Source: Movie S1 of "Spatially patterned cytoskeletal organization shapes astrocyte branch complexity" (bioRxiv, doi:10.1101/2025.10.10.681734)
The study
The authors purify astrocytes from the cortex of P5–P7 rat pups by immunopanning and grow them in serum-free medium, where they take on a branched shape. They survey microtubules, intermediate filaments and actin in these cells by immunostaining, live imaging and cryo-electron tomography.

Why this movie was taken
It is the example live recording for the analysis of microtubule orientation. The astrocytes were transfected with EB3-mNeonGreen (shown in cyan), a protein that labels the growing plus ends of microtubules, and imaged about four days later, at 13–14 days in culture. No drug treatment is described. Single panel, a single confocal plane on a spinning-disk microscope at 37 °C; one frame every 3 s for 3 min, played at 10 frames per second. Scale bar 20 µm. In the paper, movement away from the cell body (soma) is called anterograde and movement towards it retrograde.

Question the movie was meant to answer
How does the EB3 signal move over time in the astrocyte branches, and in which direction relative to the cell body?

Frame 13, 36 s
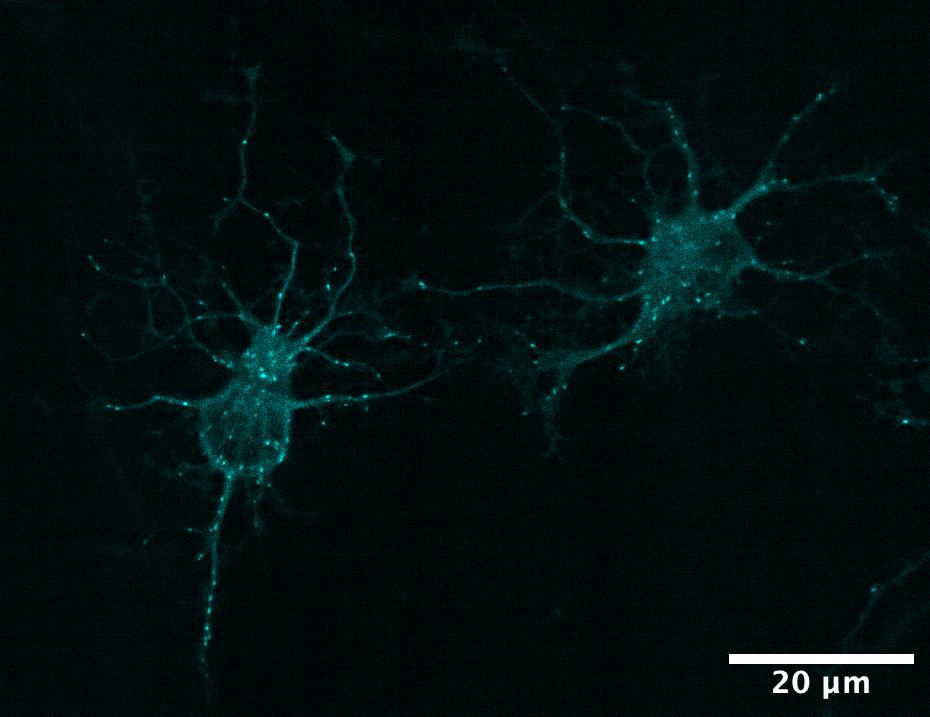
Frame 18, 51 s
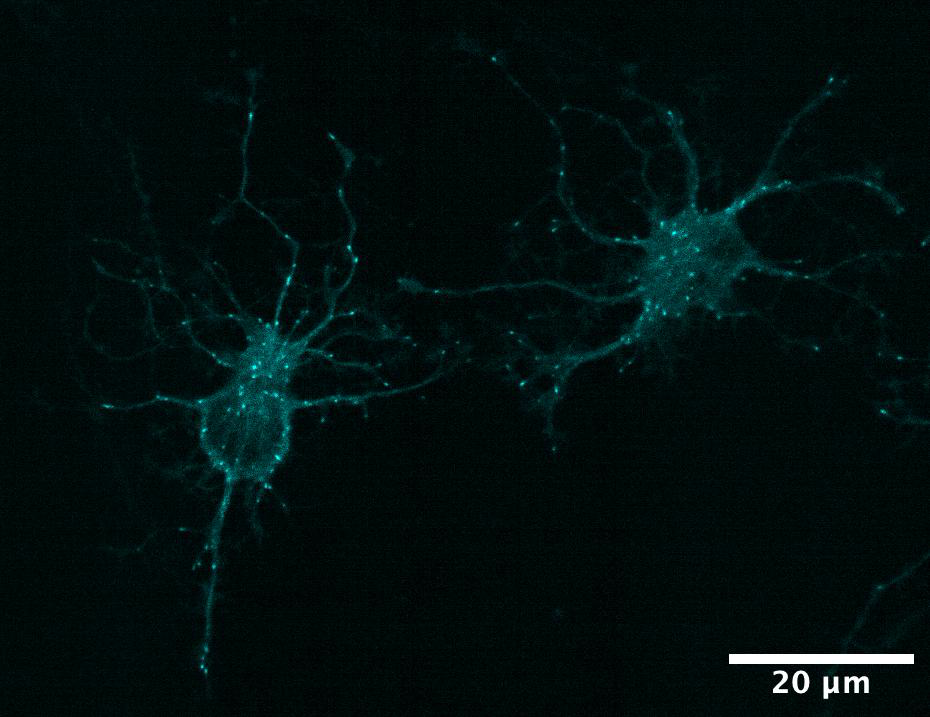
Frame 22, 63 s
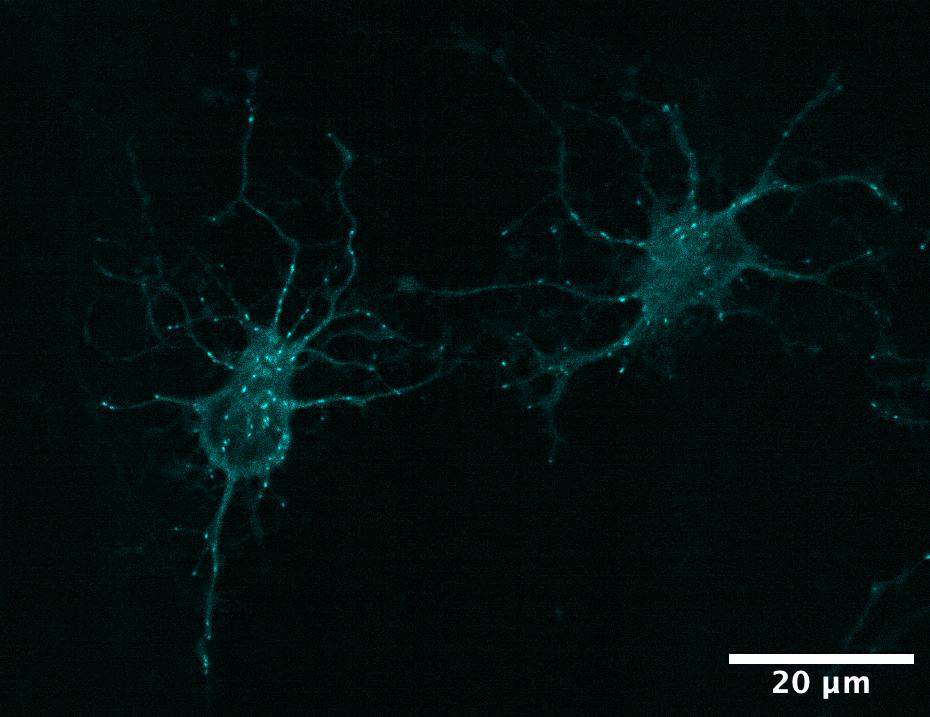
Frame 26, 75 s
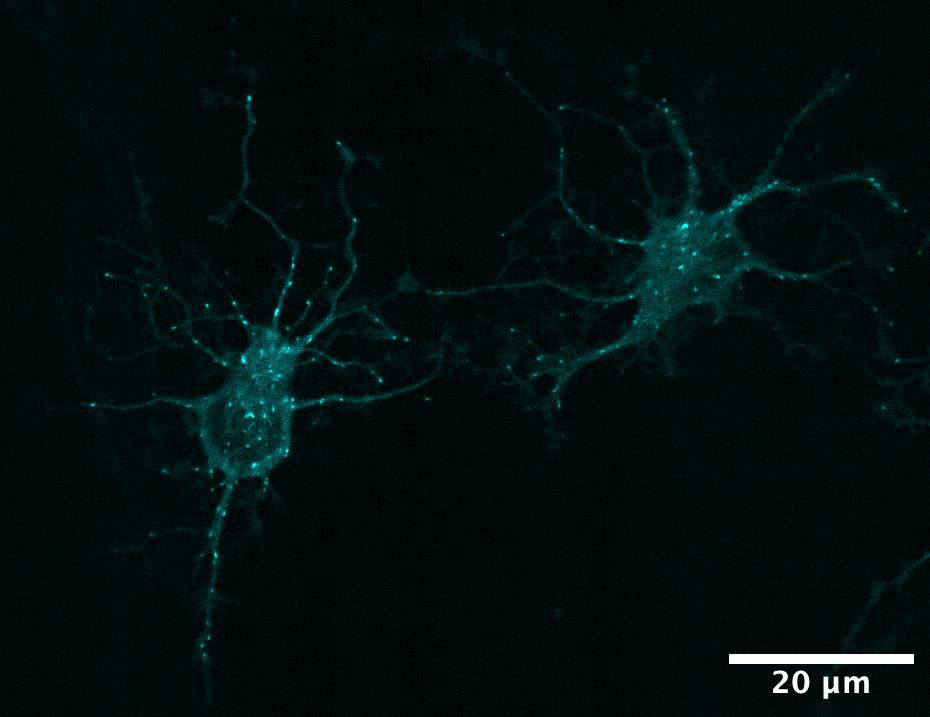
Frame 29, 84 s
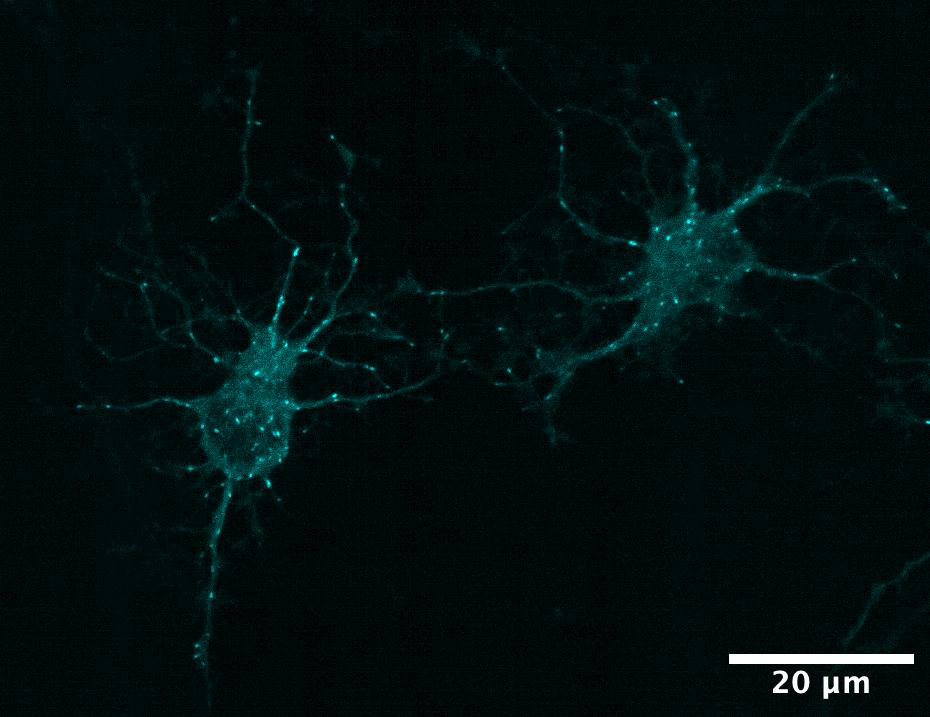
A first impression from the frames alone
Inward-growing microtubules recur at the same few distal sites. Seen: the rare retrograde EB3 comets are not scattered. The same tail carries one at 24–42 s (about 2.4 µm) and another at 135–153 s (about 3.3 µm, inward at seven consecutive positions). The same lateral branch carries inward shifts at 24–42 s and 156–168 s. Known: minus ends can be anchored or nucleated away from the centrosome. Inference: these branches may have fixed distal sites (a local nucleator, or one long-lived plus-end-in microtubule that is repeatedly rescued) that feed plus ends back toward the soma, while the rest of the arbor is plus-end-out. Alternatives are a process of another cell joining the tail, or chance recurrence among few events, since about two false inward runs are expected in the whole movie.

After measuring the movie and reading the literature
Few inward-growing microtubules in two cultured astrocytes
In one film of two cultured astrocytes most microtubules grow outward; two inward-growing ones stand out clearly in one thin tail and two beside one branch fork, but others occur elsewhere and a test for shared starting sites was not significant.

The claim needed a test that inward starts cluster, and that test did not reach significance: 2-3 pairs of starts lay within 2 um against 0.7-1.2 expected (p = 0.14 and 0.12). Tests of cause cannot be run, since the film has one label and lasts three minutes.

Growing ends in these two astrocytes run mostly outward. Strict tracking gave 116 outward and 7 inward tracks, but shuffled frames gave about 3 inward and as many as 9; a kymograph search gave 12 inward against 7 by chance, at most 12. Over all branches, then, inward runs cannot be told from chance links among dense outward comets. Individual runs were therefore tested by laying each one's path at other times. The paths were chosen after the runs had been seen, so these controls are optimistic.

Of the four runs reported, three are supported. In the left cell's thin tail a comet moves 2.4 um inward at 24-42 s (0 of 42 controls as high) and another at about 132-150 s (0 of 39), cleanly for about 1.8 um before it merges with the swelling. A third is weaker. Their first-seen positions span about 1.8 um, so they do not mark one point. On the right cell's lateral branch the run at 24-42 s fails (12 of 42), that at 156-171 s is supported (1 of 47), and a longer one at 72-120 s had been missed (0 of 36). These two supported runs start within about 0.3 um, just proximal to the fork.

Inward runs also appear in three other branches, with two starting close together at a small fork of the left cell, the second weak. They are not limited to the two named sites.

The plainest reading is a few plus-end-in microtubules, unevenly spread. Whether any comes from a fixed nucleator, an anchored minus end or one rescued microtubule is untested. The tail may belong to a cell below the frame: its clear comets go inward, it reaches the frame edge, and a faint inward feature lies near that edge.

The paper plots retrograde runs in Fig. 3B, 3C and 3F and reports 13% mixed-polarity branches; the passages read do not map start sites. Preferential comet starts at branch points are known in Drosophila dendrites, and Cep215 in astrocyte processes. What remains is a weak hint at one fork.

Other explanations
1. Fixed fork-linked source, or one rescued plus-end-in microtubule: about 15%. For: close starts at two forks. Against: clustering not significant; only 2 supported runs at the best site.
2. The tail belongs to a cell below the frame: about 25%, tail only. For: both clear tail comets go inward; the tail reaches the bottom edge; a faint inward feature in frames 2-8 at y 712->704 (1 of 47 controls as high). Against: the tail joins the left cell's process and fades downward, though joining does not prove ownership. A faint outward feature, frames 44-51, is not above control (9 of 39) and settles nothing.
3. Chance linking of dense outward comets. About half of a blind inward list (12 vs 7.1) and probably the lateral run at 24-42 s (12 of 42). Unlikely for the 2 tail runs and the lateral run at 72-120 s.
4. Crossing processes. A thin process crosses the left cell's right-hand branch where inward runs seemed to recur, so they were discounted. Not obvious at the tail or right fork, but a single plane cannot exclude it.
5. Drift: excluded. Tracked inward and outward speeds are alike, median 0.115 and 0.104 um/s, as expected for growth.

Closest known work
Nearest for the data: the source preprint (opened), same two cells; reports a retrograde minority and mixed-polarity branches; does not map start sites in the passages read.
Nearest for the idea: PMC7067398 (opened in passages), Drosophila dendrites; more comets start at branch points than between, and comets start from Rab5/Wnt-protein puncta. Same kind of event; different cell, with markers and genetics that are absent here.
PMC7550586 (opened in passages): Cep215 in astrocyte processes and at centrosomes; EB1-GFP comets traced in both directions in P19-derived cells; no recurrent start sites in the passages read.
PMC13137944 (opened in passages): review; mixed polarity and Golgi-outpost nucleation in ramified microglia.
PMC11703082, PMC4947180, PMC7540923: abstracts or openings only.
Left as new: only the unproven hint that two inward runs start about 0.3 um apart at one astrocyte fork.

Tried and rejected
Low-threshold tracking (about 860 spots per frame) gave 169 inward tracks, treated as noise links after the stricter rerun. High thresholds left 1 and 0 inward tracks and lost the dim tail comets. The first kymograph detector was close to or only modestly above its null for inward runs; a local-contrast version did no better over all branches and fell below its null at loose thresholds. Inward runs on the left cell's right-hand branch were discounted for a crossing process. The lateral run at 24-42 s and the faint outward tail feature failed their controls. Clustering not significant; it used the blind candidate list, which includes chance runs, and was not repeated on supported runs alone.

